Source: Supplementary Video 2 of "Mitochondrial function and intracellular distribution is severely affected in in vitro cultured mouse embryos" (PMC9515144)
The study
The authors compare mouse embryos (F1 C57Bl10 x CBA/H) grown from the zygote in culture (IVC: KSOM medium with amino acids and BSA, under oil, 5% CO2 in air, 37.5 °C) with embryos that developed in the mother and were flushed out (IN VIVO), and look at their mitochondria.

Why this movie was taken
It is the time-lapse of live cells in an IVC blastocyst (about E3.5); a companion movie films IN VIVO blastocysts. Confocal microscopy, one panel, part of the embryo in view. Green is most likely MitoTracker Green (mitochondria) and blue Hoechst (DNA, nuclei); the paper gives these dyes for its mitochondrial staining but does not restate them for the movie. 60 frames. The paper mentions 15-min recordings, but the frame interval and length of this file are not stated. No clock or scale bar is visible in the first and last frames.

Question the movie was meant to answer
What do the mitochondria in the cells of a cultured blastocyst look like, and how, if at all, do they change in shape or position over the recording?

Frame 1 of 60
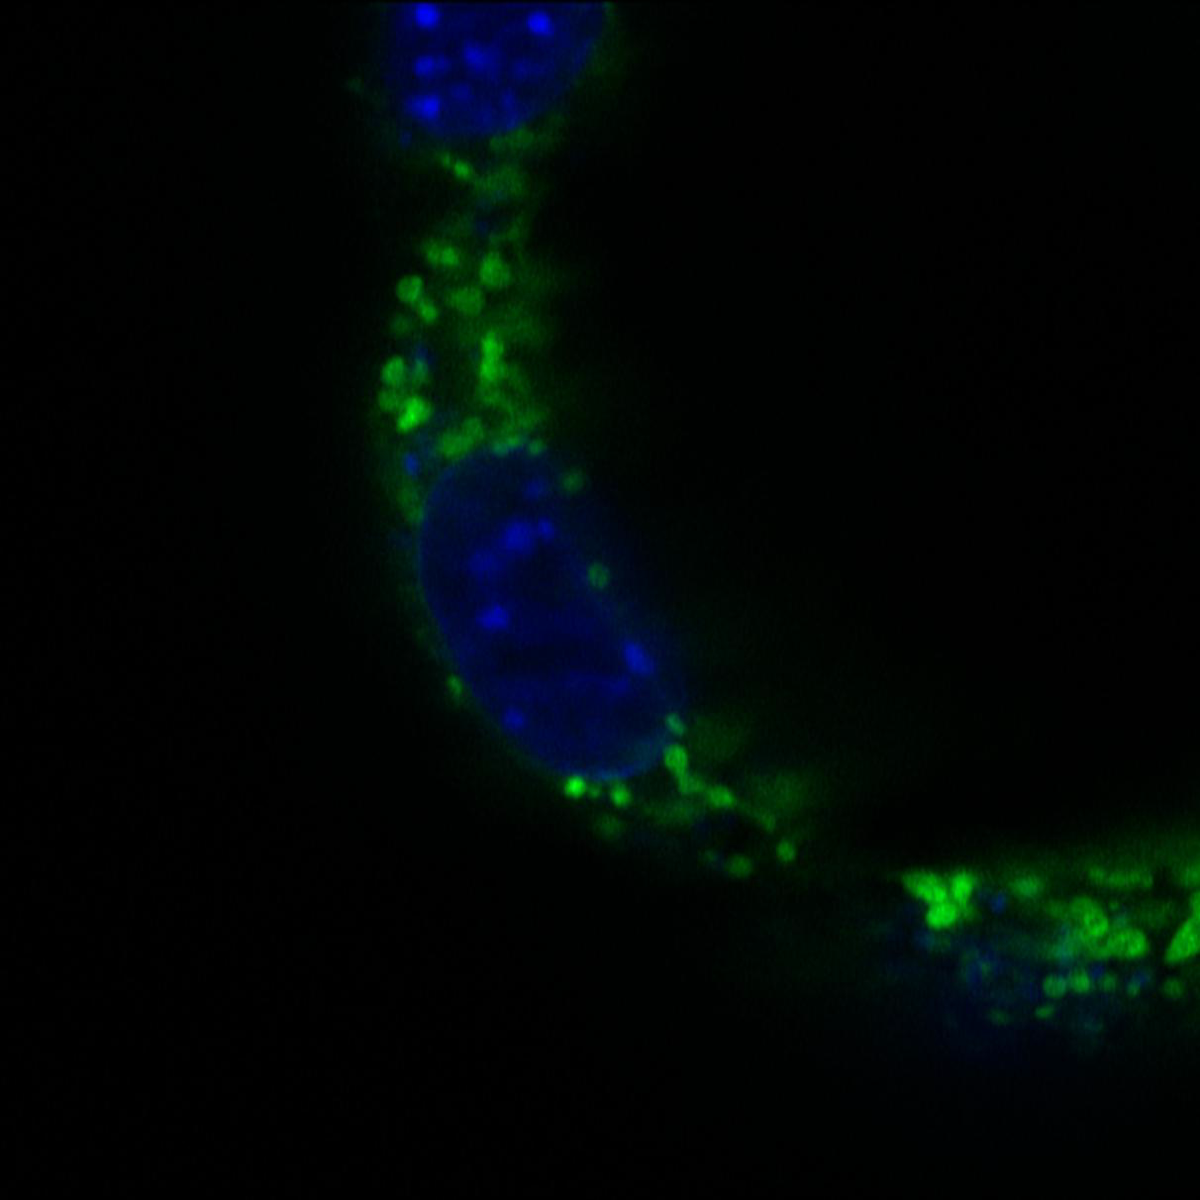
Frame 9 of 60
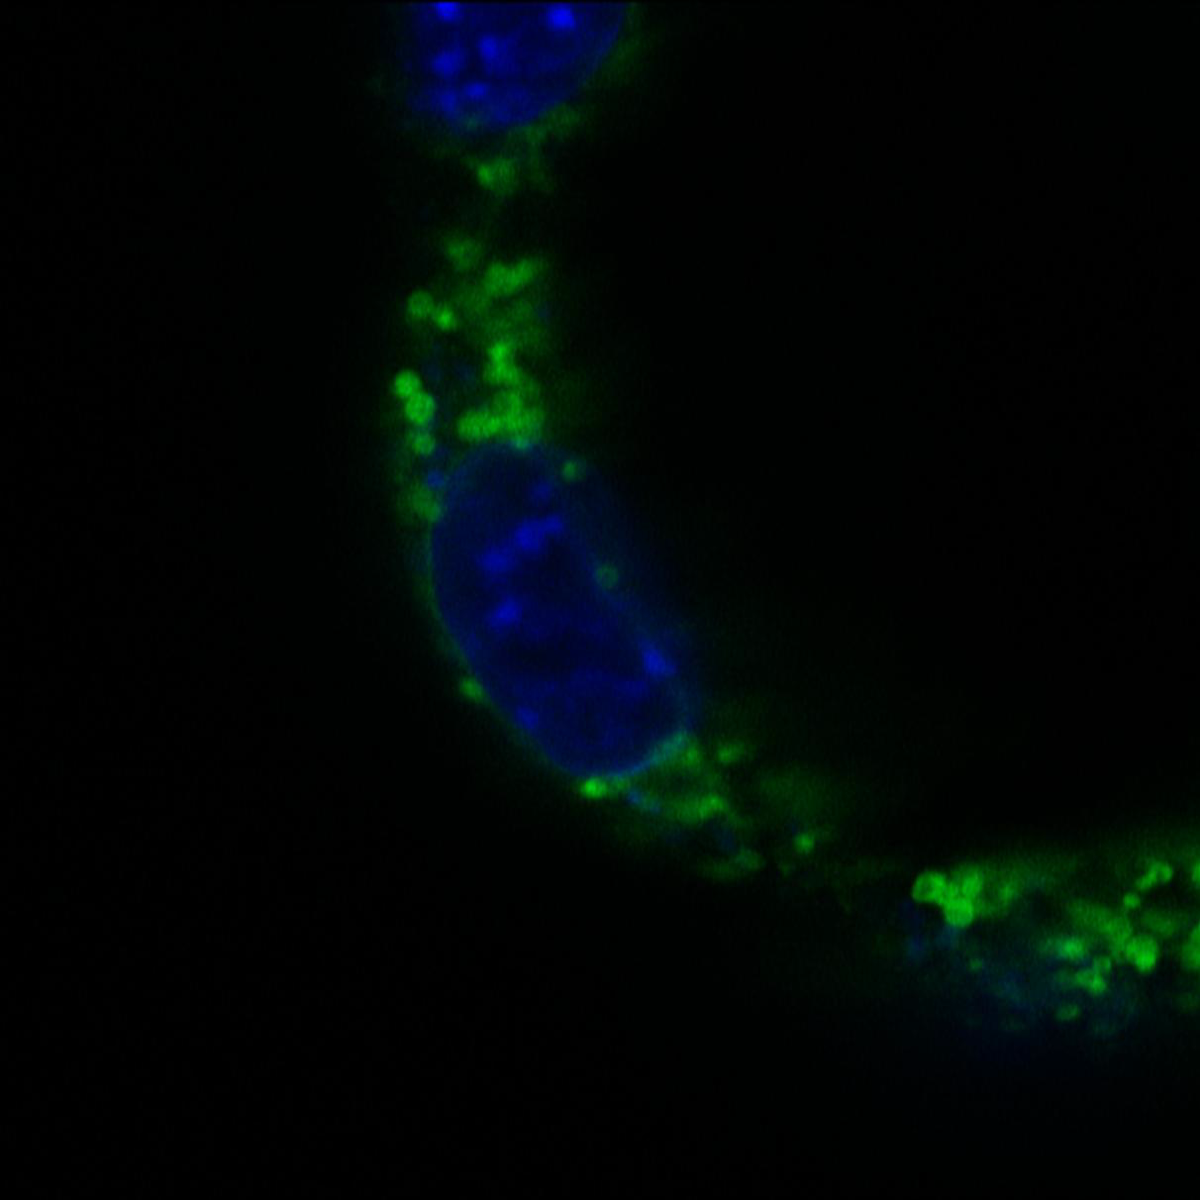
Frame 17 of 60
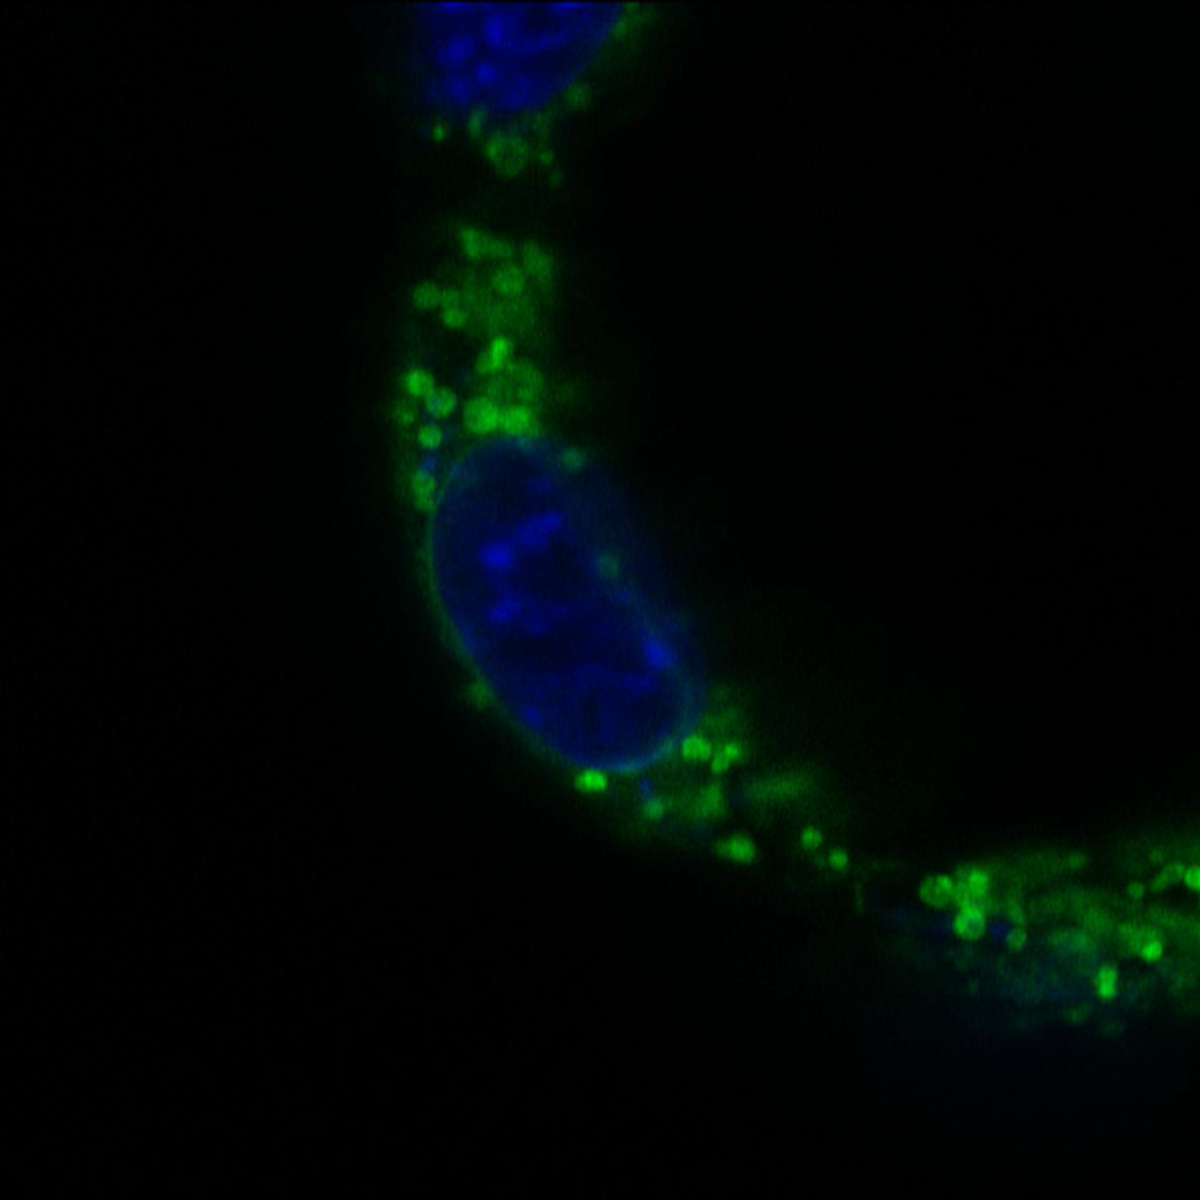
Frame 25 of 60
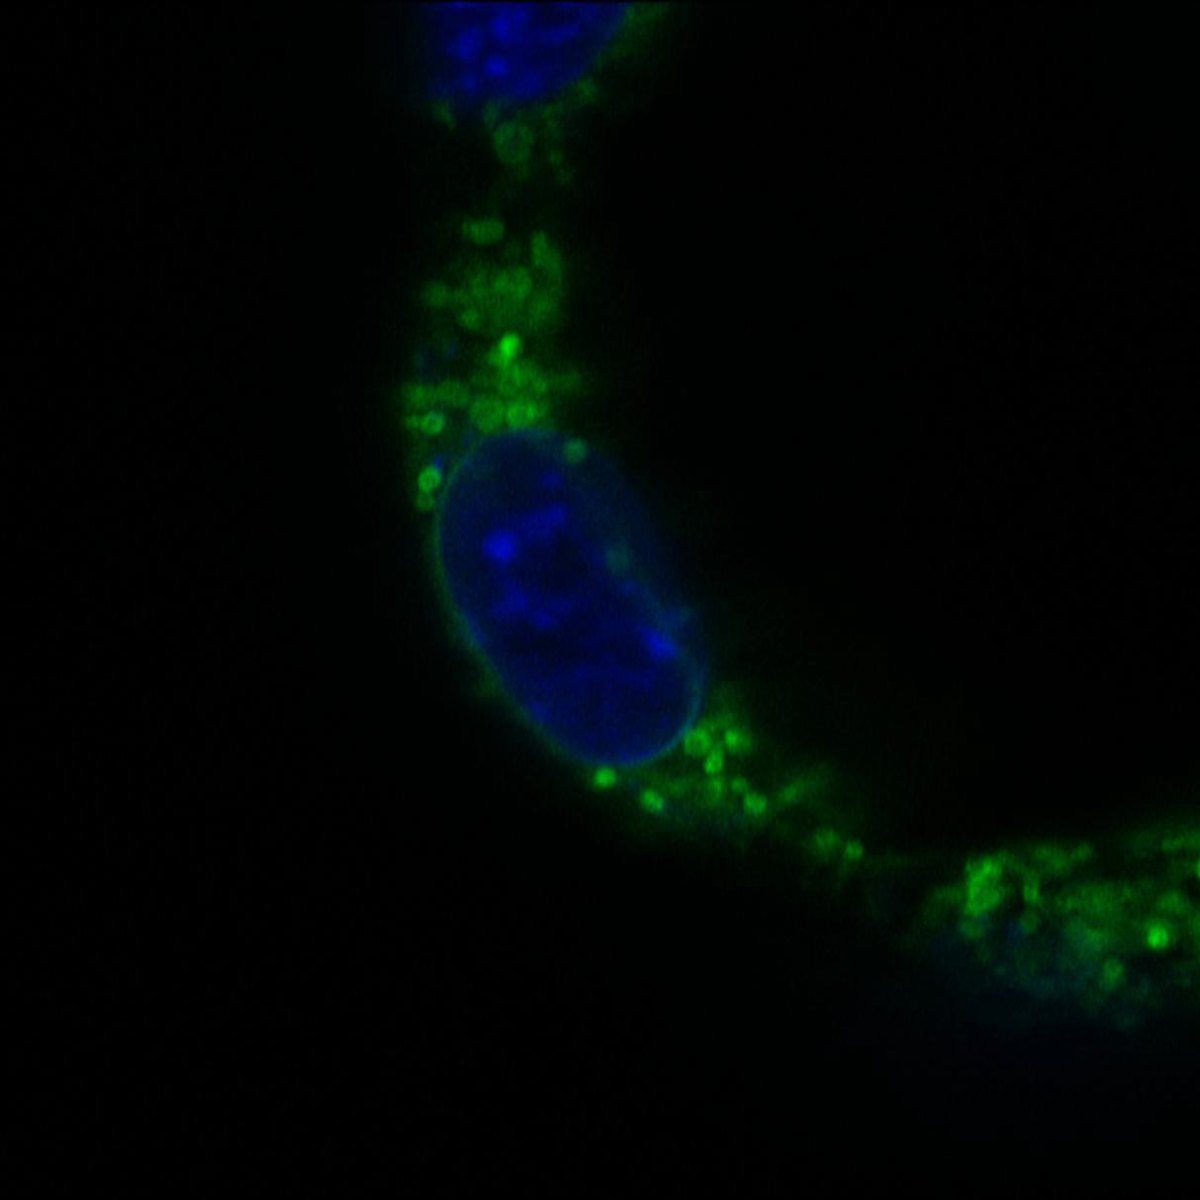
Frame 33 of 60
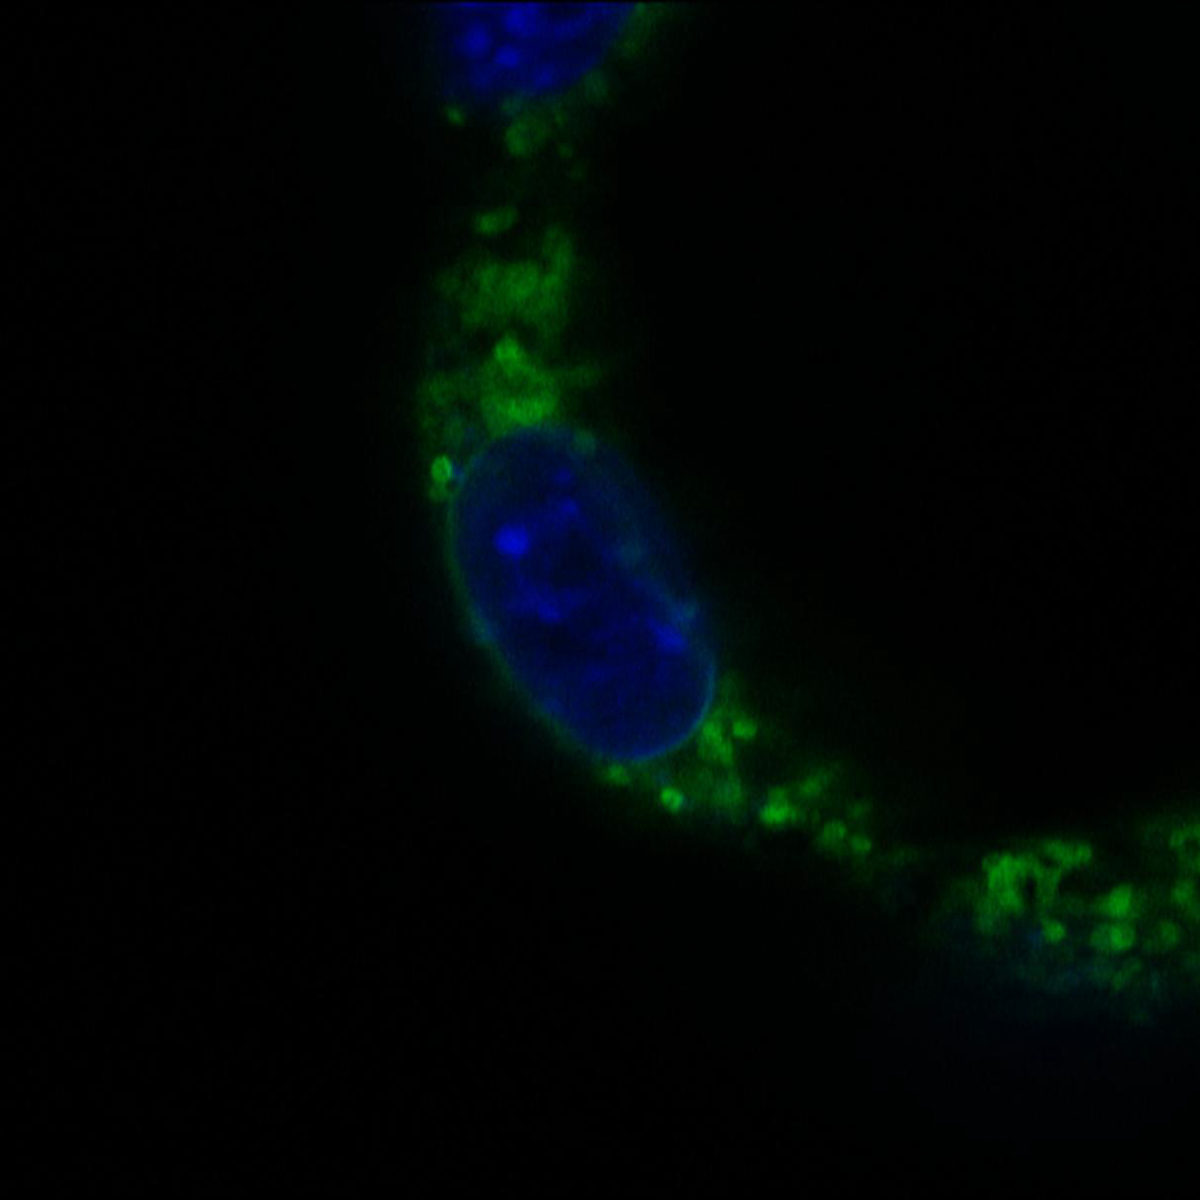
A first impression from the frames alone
The most thread-like mitochondrion near the central nucleus is lost within the first few frames, at the onset of imaging. Frames 1-2 show a curved, partly branched thread or chain running from the nuclear pole toward the neighbouring cell. By frames 4-7 only short pieces and round bodies remain, and no comparable thread returns near this nucleus. Inference: if this is light-induced beading or fission, some of the roundness attributed to culture could be made by the recording itself. A tilt out of the optical section or touching organelles drifting apart would look the same. One organelle is weak evidence, but the timing bears directly on the IVC versus IN VIVO comparison.

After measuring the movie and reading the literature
Early loss of one thread is likely ordinary
One beaded mitochondrial thread in a cultured mouse embryo breaks up or moves out of view in the first few frames, but a thread in the one mother-grown embryo filmed does much the same, and nothing tested here shows whether the laser, normal motion or splitting is the cause.

The tests that would name the cause (z-stack, light-dose series, unexposed siblings) cannot be made from these files. What follows rests on one chain in one IVC cell and one thread in one IN VIVO embryo.

Seen: in frame 1 of the cultured blastocyst a beaded, bent chain leaves the pole of the central nucleus. It looks most continuous in frame 2, its outer limb shortens in frames 3-4, and compact bodies remain by frames 5-6. The longest pole object is 60-97 px in frames 1-4, 71 px at frame 7, and at most 57 px from frame 8 until an 89 px object at frame 60. The first reader saw a real change, slightly overstated: a hook remains at frame 7, an elongated object returns at the end, and the frame-1 'thread' may be touching bodies.

Untested: whether light did it. Three things favour ordinary motion in a single plane, which I put at about 70%. A thread in the IN VIVO movie also shrinks to a dot over frames 1-8 beside a tube that stays. Elongated structures also appear later, in the neighbouring IVC cell and in IN VIVO. And the section changes, nuclear correlation to frame 1 falling to 0.936 at frame 7 and 0.494 at frame 60.

Against that reading: the section shift over frames 1-7 is small. Early loss in both movies is also what light acting on both would give. The first IVC step has the largest change (0.147) and IN VIVO aspect ratio dips from 1.95 to 1.65 over frames 1-6, recovering at frame 10. IVC tubeness has no onset drop, but that measure did not register the visible thread loss, so it is weak. Bleaching cannot explain frames 1-7, where green is flat. Over the whole film dimming accounts for nearly all the IVC tubeness decline but only about half of the IN VIVO one, so slow light damage stays possible. I give normal fission 15% and onset light damage 10%.

For the paper's comparison, by eye most bodies near this nucleus are already round in frame 1, so the recording after frame 1 did not make those round; exposure before it is unknown. The paper does not describe the event. Fig 4B shows the thread, but by eye its IVC panels labelled 0, 10, 30 and 60 s are movie frames 3, 7, 11 and 1, so the figure shows the thread forming where the movie shows it going. Light-induced rounding with this dye is already published; rapid laser beading was found with red dyes, not MitoTracker Green.

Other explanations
1. Light-induced beading or fission at onset, about 10%. For: loss in the first frames in one thread of each movie; IN VIVO median object aspect ratio falls from 1.95 to 1.65 over frames 1-6, though it is back at 1.95 at frame 10 and noisy; first IVC step has the largest change. Against: by eye most bodies near this nucleus are already round in frame 1 (not counted; median aspect ratio 1.69); no IVC tubeness drop (weak test); IN VIVO tubes persist for tens of frames. Exposure before frame 1 is unknown.
2. Spontaneous fission unrelated to light, about 15%. Frames 3-5 fit a thread pinching into bodies; it cannot be told from touching bodies separating.
3. Display or frame-order artefact, under 3%. Nuclear correlation falls and bleaching progresses in movie order.
4. Slow light damage over the whole film is a separate claim and is not excluded. Whole-frame tubeness ends at 0.638 IVC (bleach-only control 0.644) and 0.642 IN VIVO (control 0.679), so about half the IN VIVO decline is unexplained by dimming. The IVC pole (0.67 to 0.59) and upper region (0.67 to 0.57) fall more, and had no regional bleach control. Blur alone lowers the measure too.

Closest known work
Nearest: PMC8161535 (opened in part): extensive illumination makes mitochondria swell and turn round and hollow, with MitoTracker Green FM shown under Hessian-SIM in fibroblasts. Same dye and possible end state; differs in cells, light, and a population-wide change over many frames rather than one chain. Left as new: nothing established, only an unproven single case in a blastocyst.
PMC11853634 (opened in part): laser-induced pearl-necklace mitochondria within seconds in fission-limited fibroblasts with red dyes; MitoTracker Green did NOT give it. The chain here is beaded from frame 1.
PMC9515144 (source, opened): round, less mobile IVC mitochondria, not this event.
PMC9428105 (abstract opening only): visible light and mouse embryo development.
PMC7277391 (abstract opening only): culture oxygen and embryo ultrastructure against flushed controls, by electron microscopy.

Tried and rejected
Object aspect ratio over time: noisy because objects merge; flat in IVC, with an early IN VIVO dip that recovers. A first Hessian run returned nothing and was redone at half resolution with synthetic, bleach and blur controls; it proved insensitive to the single thread. Frame-to-frame decorrelation falls over the whole film in both movies (block means 0.102 to 0.044 IVC, 0.116 to about 0.055 IN VIVO), which fits dimming, settling or slowing and was not separated. The frame interval could not be recovered because the Fig 4B labels do not match equal steps. Not run: systematic count of threads gained and lost in both movies.

